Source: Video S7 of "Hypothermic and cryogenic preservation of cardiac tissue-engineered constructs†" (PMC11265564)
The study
The authors build thin cardiac constructs from 90% human iPSC-derived cardiomyocytes and 10% human fetal cardiac fibroblasts in a gelatin-collagen hydrogel, supported by a hexagonal mesh of polycaprolactone fibres (hexagon side 400 µm as made). They store constructs cold (4 °C) or frozen for three days, then test them after rewarming.

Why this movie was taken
It belongs to a comparison of cardiomyocyte age, with cells put into constructs at differentiation day 10, 14 or 21. This one is taken to be day-21 cells after seven days of construct culture, before any preservation. It is a single-panel, unstained bright-field view, with no fluorescent marker, filmed through a microscope with the construct on a warm plate at 37 °C. Methods state twenty-second videos; no clock or scale bar is printed.

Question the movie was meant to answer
Does a construct of this cell age contract before preservation, and if so, how is movement distributed in space and time?

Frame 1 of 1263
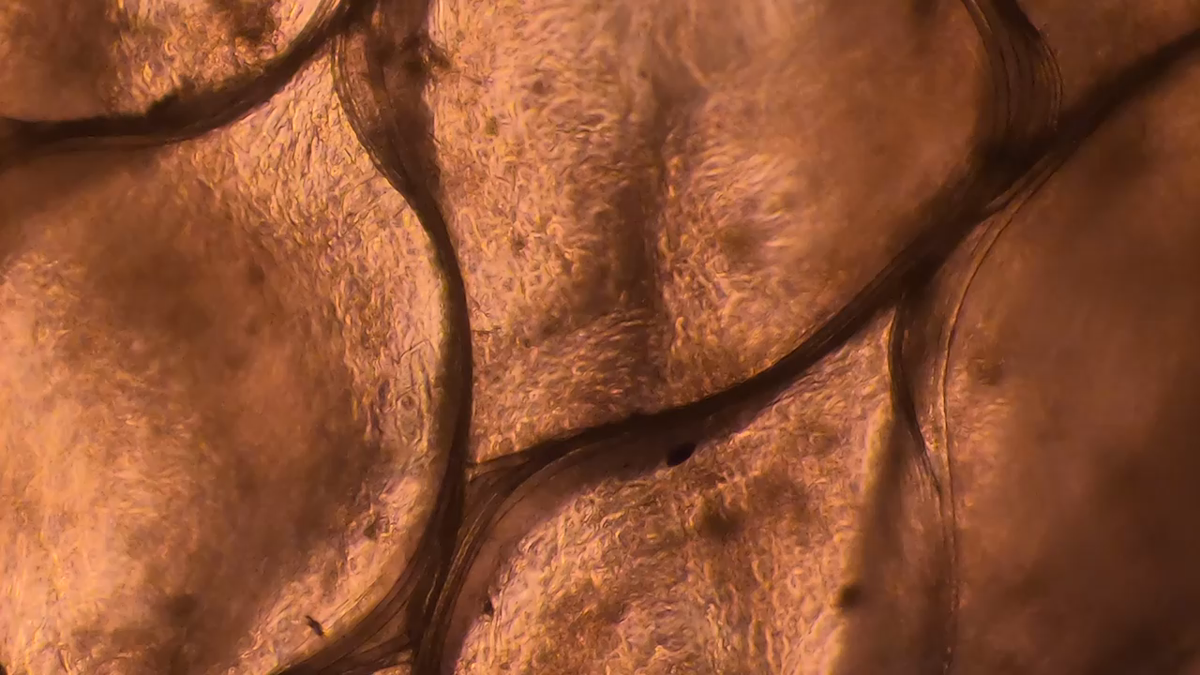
The construct is a thin sheet of human heart muscle: iPSC-derived cardiomyocytes, with about one fetal fibroblast for every nine, held in a gelatin-collagen gel. In working cardiomyocytes, an action potential opens L-type calcium channels, the sarcoplasmic reticulum releases more calcium, and myosin pulls on actin; SERCA and the sodium-calcium exchanger then clear the calcium and the cell relaxes. Immature iPSC-derived cells often pace themselves, and gap junctions can pass excitation between neighbours. Fibroblasts deposit and tighten matrix, while the polycaprolactone mesh provides an elastic load. The movie asks whether this construct, probably made with day-21 cells, beats before any cold storage, and whether the pores move together.

After a week of culture, cells fill the pores as a dense, continuous tissue. Small, closely packed cell outlines reach the fibre bundles, and in places the texture runs in swirls, suggesting local alignment. Darker, blurred regions, as in the close-up, are probably thicker or out-of-plane tissue; they are not evidence of death. The stacked fibres bow into curves instead of straight hexagon sides, perhaps because the tissue has compacted and pulled on them, although handling could also bend them. One still cannot separate rest from contraction, so this is only a positional reference.

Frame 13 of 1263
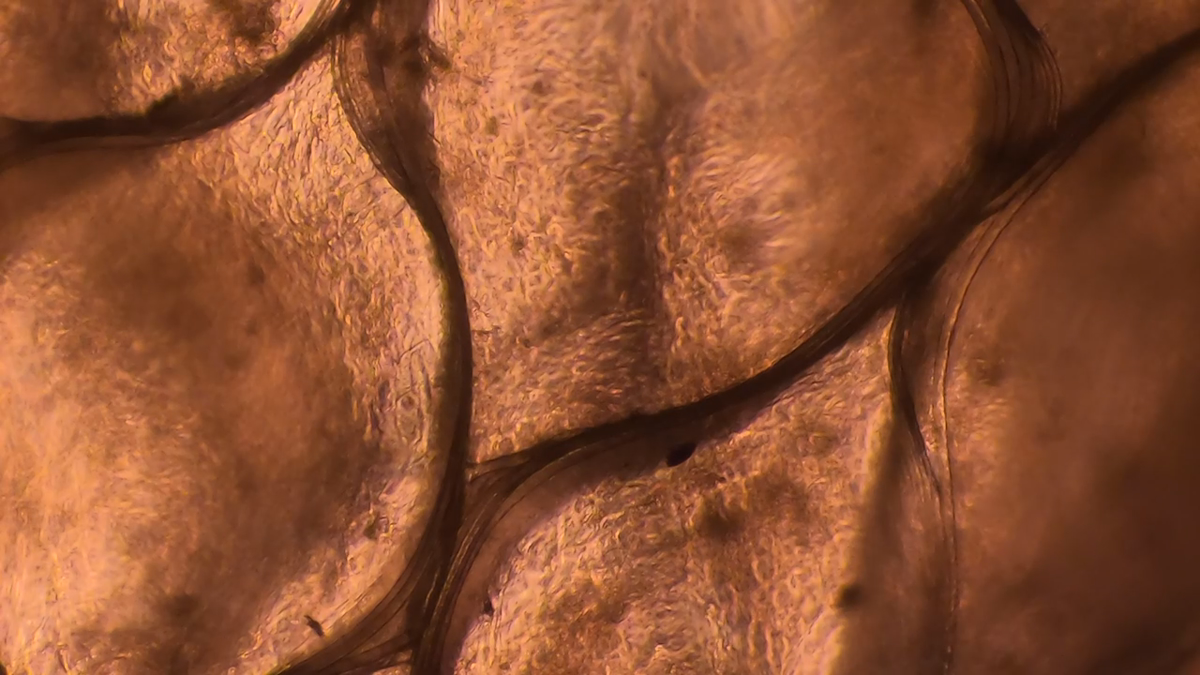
A small patch of muscle at the base of the left pore is relaxing from a contraction that began before the recording. Its cell edges spread back toward their resting places over these frames, while cells elsewhere, including those at the curved bundle and at the right-hand junction, show no shortening of their own. The field as a whole settles by less than a micrometre, which carries cells and fibres together and so is not contraction.

If the clip lasts about twenty seconds, this covers only about 0.2 s, a usual time for relaxation as SERCA and the sodium-calcium exchanger lower cytosolic calcium and myosin lets go of actin. Calcium and voltage are unlabelled, so that sequence is inferred from the movement. The rest of the tissue may be between beats, quiescent, or too weak to deform the gel. At least one group of cells in this construct can therefore contract before any cold storage.

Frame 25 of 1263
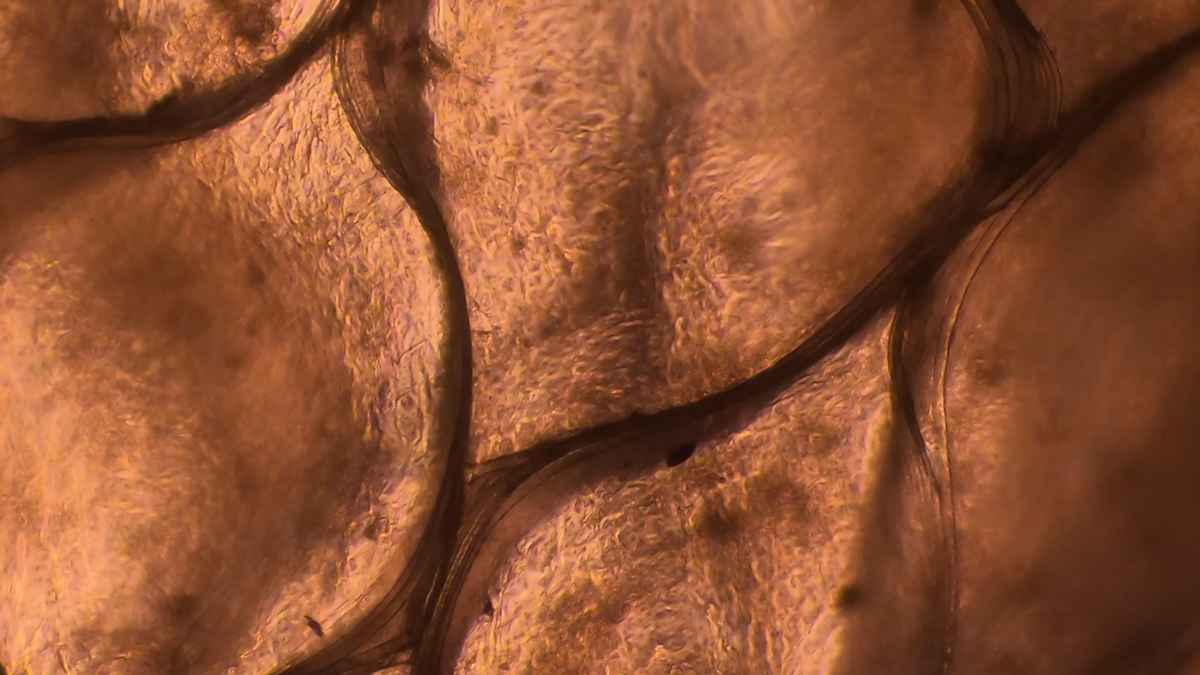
The patch at the base of the left pore completes its relaxation and comes to rest, and no other cells contract. Its edges stop moving by about frame 22, and the outlines beside the fibre bundles and at the right-hand junction keep their places relative to one another.

On the assumed twenty-second clip, roughly 0.4 s have passed. A relaxation that ends in a steady position fits an ordinary twitch rather than a lasting contracture: calcium has probably been cleared, few cross-bridges are cycling, and the stretched gel has drawn the cells back to length. The first frame was therefore not a resting position for this patch, although it may have been for the rest of the tissue. Whether this group paces itself or answered an impulse from outside the view cannot yet be told.

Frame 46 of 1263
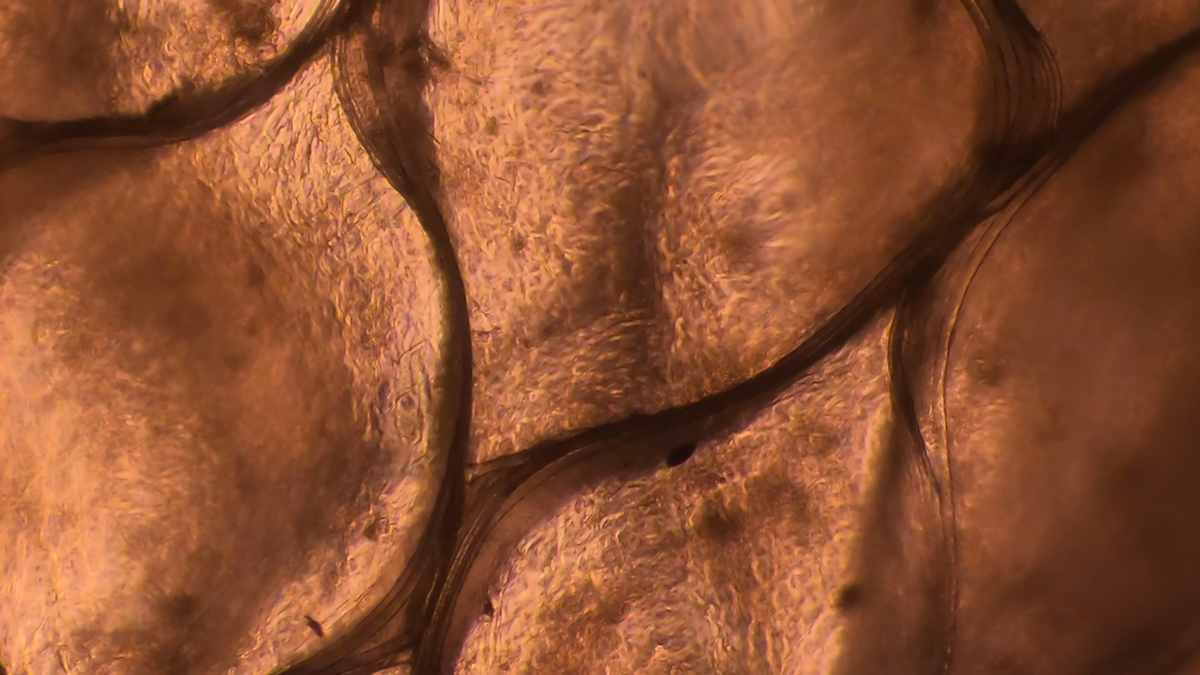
The tissue rests everywhere I can follow it, including the patch at the base of the left pore that has just relaxed. The rounded cell beside the curved bundle and its elongated neighbours keep their distance from the fibre, and cells across the bundle stay put, so the two pores do not pull toward each other.

On the assumed twenty-second clip, about 0.7 s have passed, with the patch at rest for roughly the last 0.4 s. This is the diastolic pause of that group: cytosolic calcium is probably low, and if the cells pace themselves their membranes may be drifting slowly back toward threshold. Nothing here reports voltage or calcium. The silence of the other cells is not yet informative, because iPSC-cardiomyocyte rhythms often leave a second or more between beats.

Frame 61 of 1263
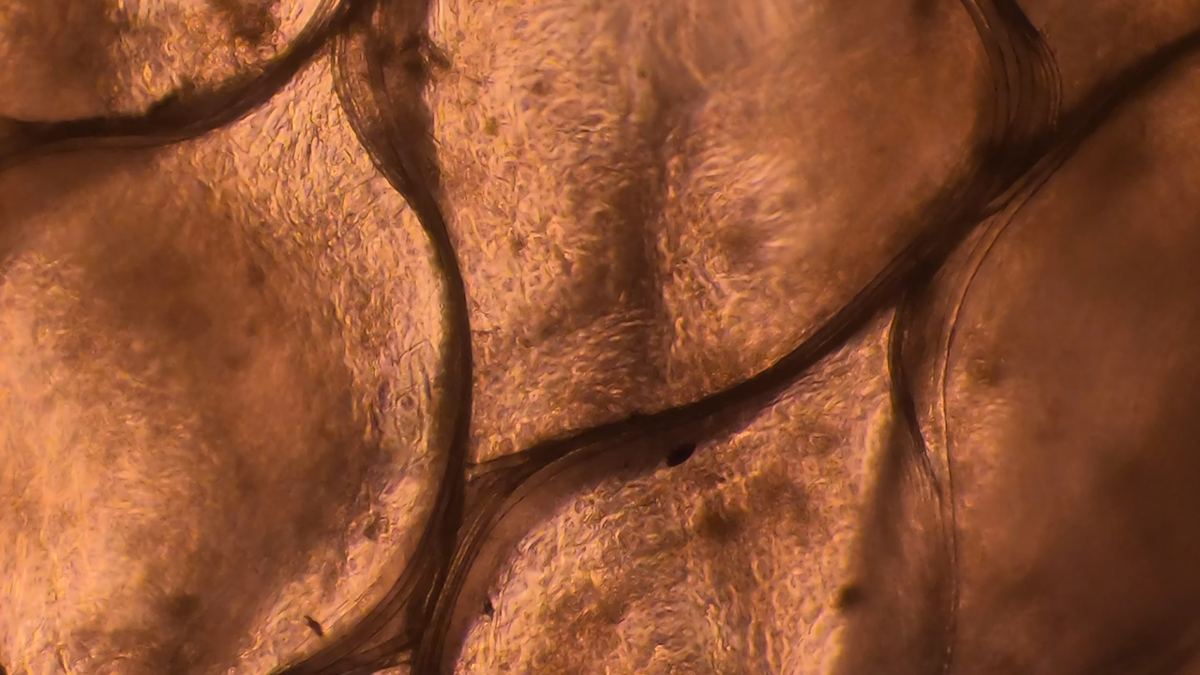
The tissue remains at rest, and the patch at the base of the left pore has not fired again. At the right-hand junction the single fibre keeps its curve and its distance from the splayed bundle, and cells in the adjoining pore hold their places.

On the assumed twenty-second clip, about 1 s has passed and the patch has rested for roughly 0.6 s, so its rhythm, if it has one, is slower than about one beat per second at this moment. In pacing iPSC-cardiomyocytes, inward pacemaker current and calcium extrusion through the sodium-calcium exchanger can carry the membrane toward threshold during such a pause, while repolarising potassium currents hold it back; the movie does not show which is acting here. The other cells could be slow, quiescent or too weak to move the mesh.

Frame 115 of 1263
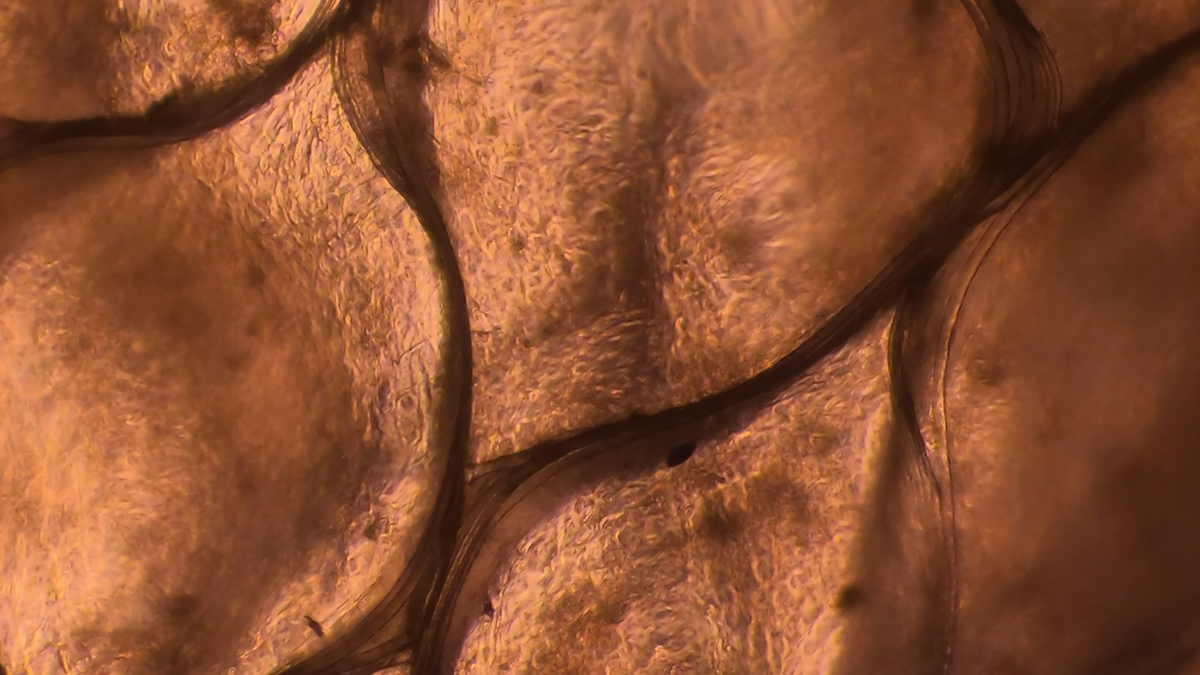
The patch at the base of the left pore beats. Its two flanks draw toward each other by about 1-2 µm, reach their shortest length near frame 88 and let go within about 0.2 s, while a much smaller spot in the lower pore twitches at almost the same time. Cells along the curved bundle, in the central pore and at the right-hand junction show no twitch. A brief shake earlier in the interval moves the whole field together and is not contraction.

On the assumed twenty-second clip, this beat comes about 1.4 s after the recording opened. Flanks moving inward show active shortening rather than passive dragging, as expected when calcium release recruits myosin along a coupled group. The patch spans roughly 120 µm if the hexagon sides still measure about 400 µm. Its movement fades out within the pore, so excitation does not spread visibly, or cells beyond it respond too weakly to see.

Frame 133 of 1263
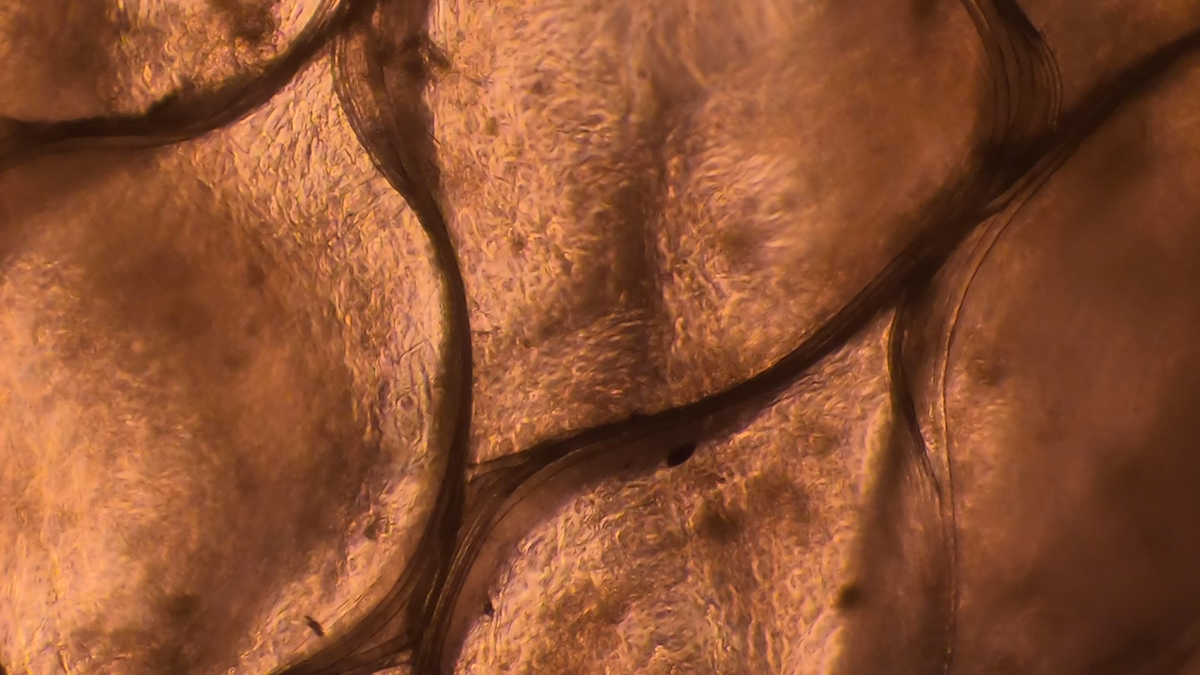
The beating patch is in its pause, fully relaxed, and no other cells twitch. At the junction where the left, central and lower pores meet, the fibre bundles keep their angle and spacing, and the rounded cell beside the curved bundle stays in place.

On the assumed twenty-second clip this covers only about 0.3 s, so stillness is expected between beats. The cells have probably restored low calcium and a negative membrane potential and are available to fire again. The lack of movement in the tissue around the patch was already evident during its last beat, and is better explained by weak or blocked spread of excitation, by resting cells that do not respond, or by a high share of non-muscle cells than by the pause itself. None of these can be separated without a voltage or calcium signal.

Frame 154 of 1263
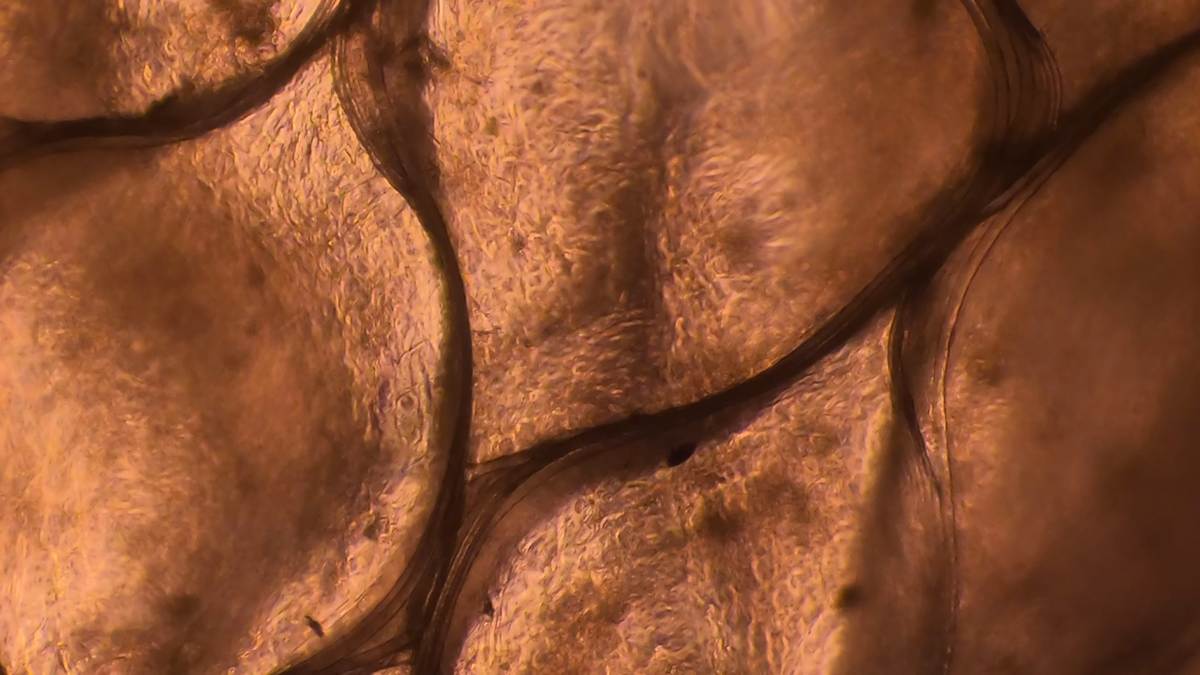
The left-pore patch stays relaxed, while a few cells in the lower pore, close to the fibre bundle, make a faint movement that peaks near frame 148. It is too small to see as shortening of any one cell, but it is confined to about 25 µm and the fibres beside it hold still, so it probably is a weak local contraction. Where the curved bundle separates the left and central pores, cells on both sides keep their spacing.

On the assumed twenty-second clip, about 2.4 s have passed. The left-pore patch shows nothing at this moment, so these two groups are not obeying one impulse here. Cells that can fire but are not well coupled would behave in this way, each following its own pacemaker. Most of the tissue shows no movement, which alone does not mean that it is dead or inexcitable.

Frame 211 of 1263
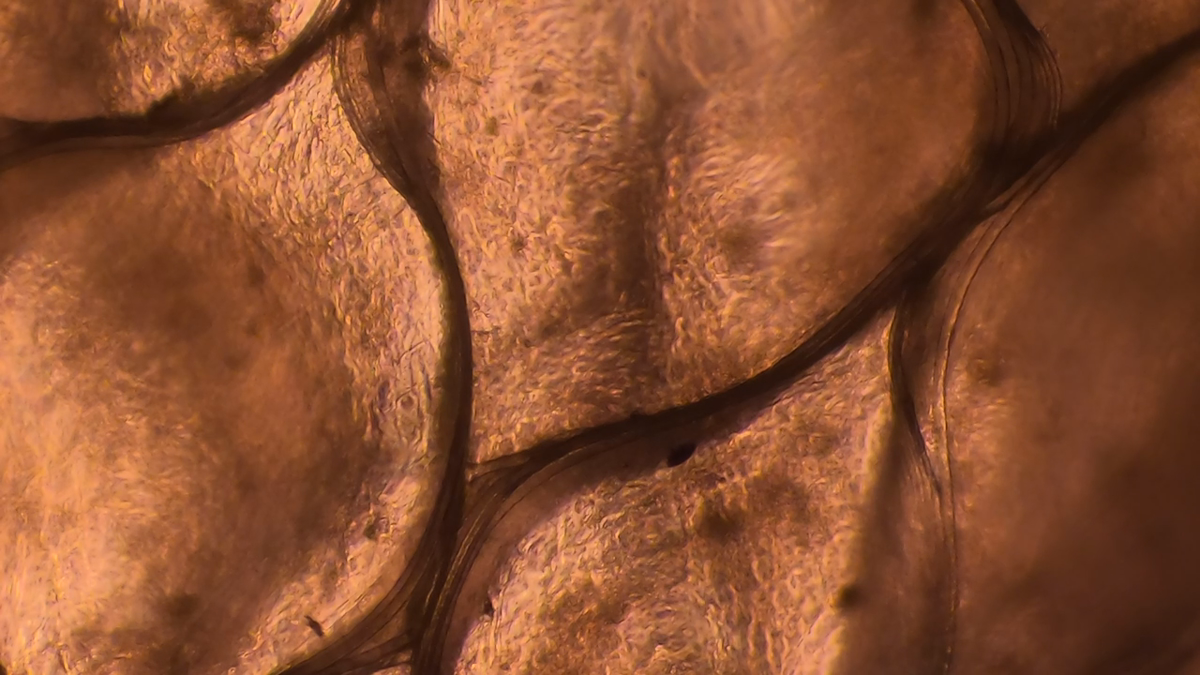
The left-pore patch beats again, shortening to its limit near frame 187 and relaxing before the interval ends. A single cell or a few cells in the lower pore, across the bundle, have already twitched near frame 157. In the central pore, cells on both sides of the dark, crease-like band keep their spacing, and the band neither narrows nor widens.

On the assumed twenty-second clip, the left-pore beat follows its last by about 1.6 s, whereas the lower-pore spot fired again after only about 1.1 s. Two groups that nearly coincided last time are now about half a second apart, which is what independent pacemakers would do. In other work, gap junctions in iPSC-cardiomyocytes are sparse and poorly organised (PMC9031673), so weak coupling is a reasonable explanation, though quiescent cells or fibroblasts between the groups would serve as well.

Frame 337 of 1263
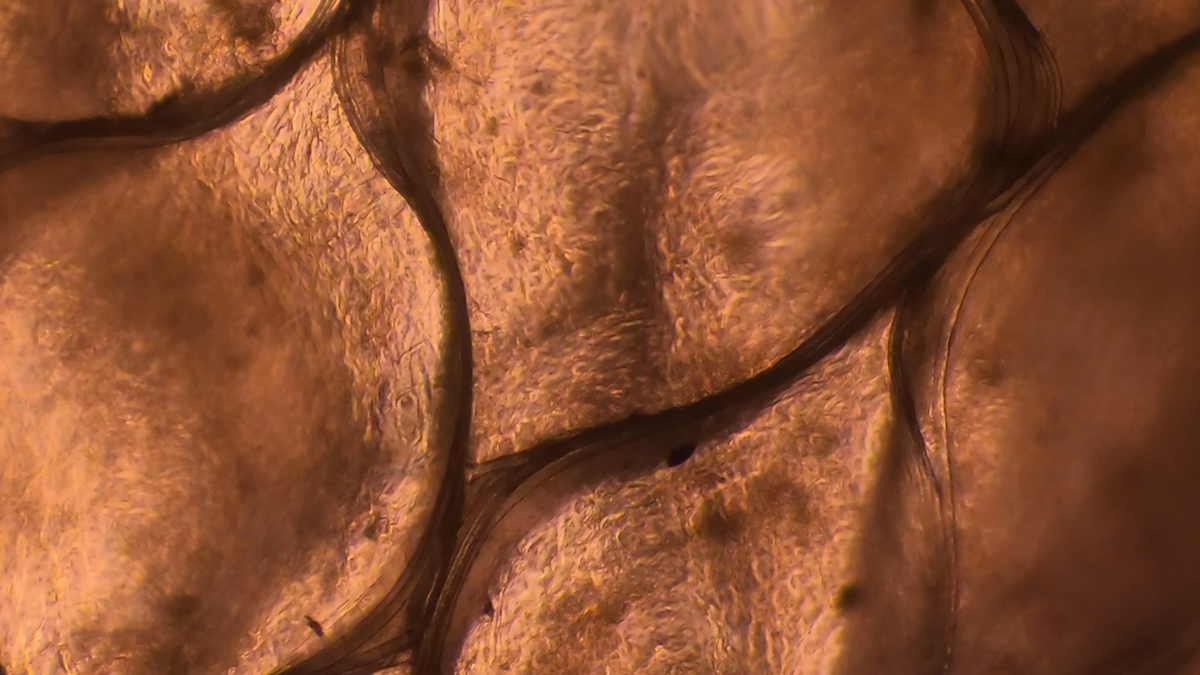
The left-pore patch contracts once more, near frame 292, and the small lower-pore spot twitches twice, near frames 229 and 310. Neither is matched by movement along the curved bundle, in the central pore's aligned cells or at the right-hand junction, where outlines and fibres hold their places.

On the assumed twenty-second clip, about 5.3 s have passed. The patch keeps an interval of about 1.7 s while the spot fires roughly every 1.1-1.3 s, so two rhythms run side by side about half a millimetre apart. Within the patch, the cells shorten almost together, as expected of a locally coupled group; between the patch and the spot there is no fixed delay, so a wave passing from one to the other is unlikely. The mesh bundles lying between them may interrupt cell contact, but the silent muscle on both sides must also fail to carry or show the impulse.

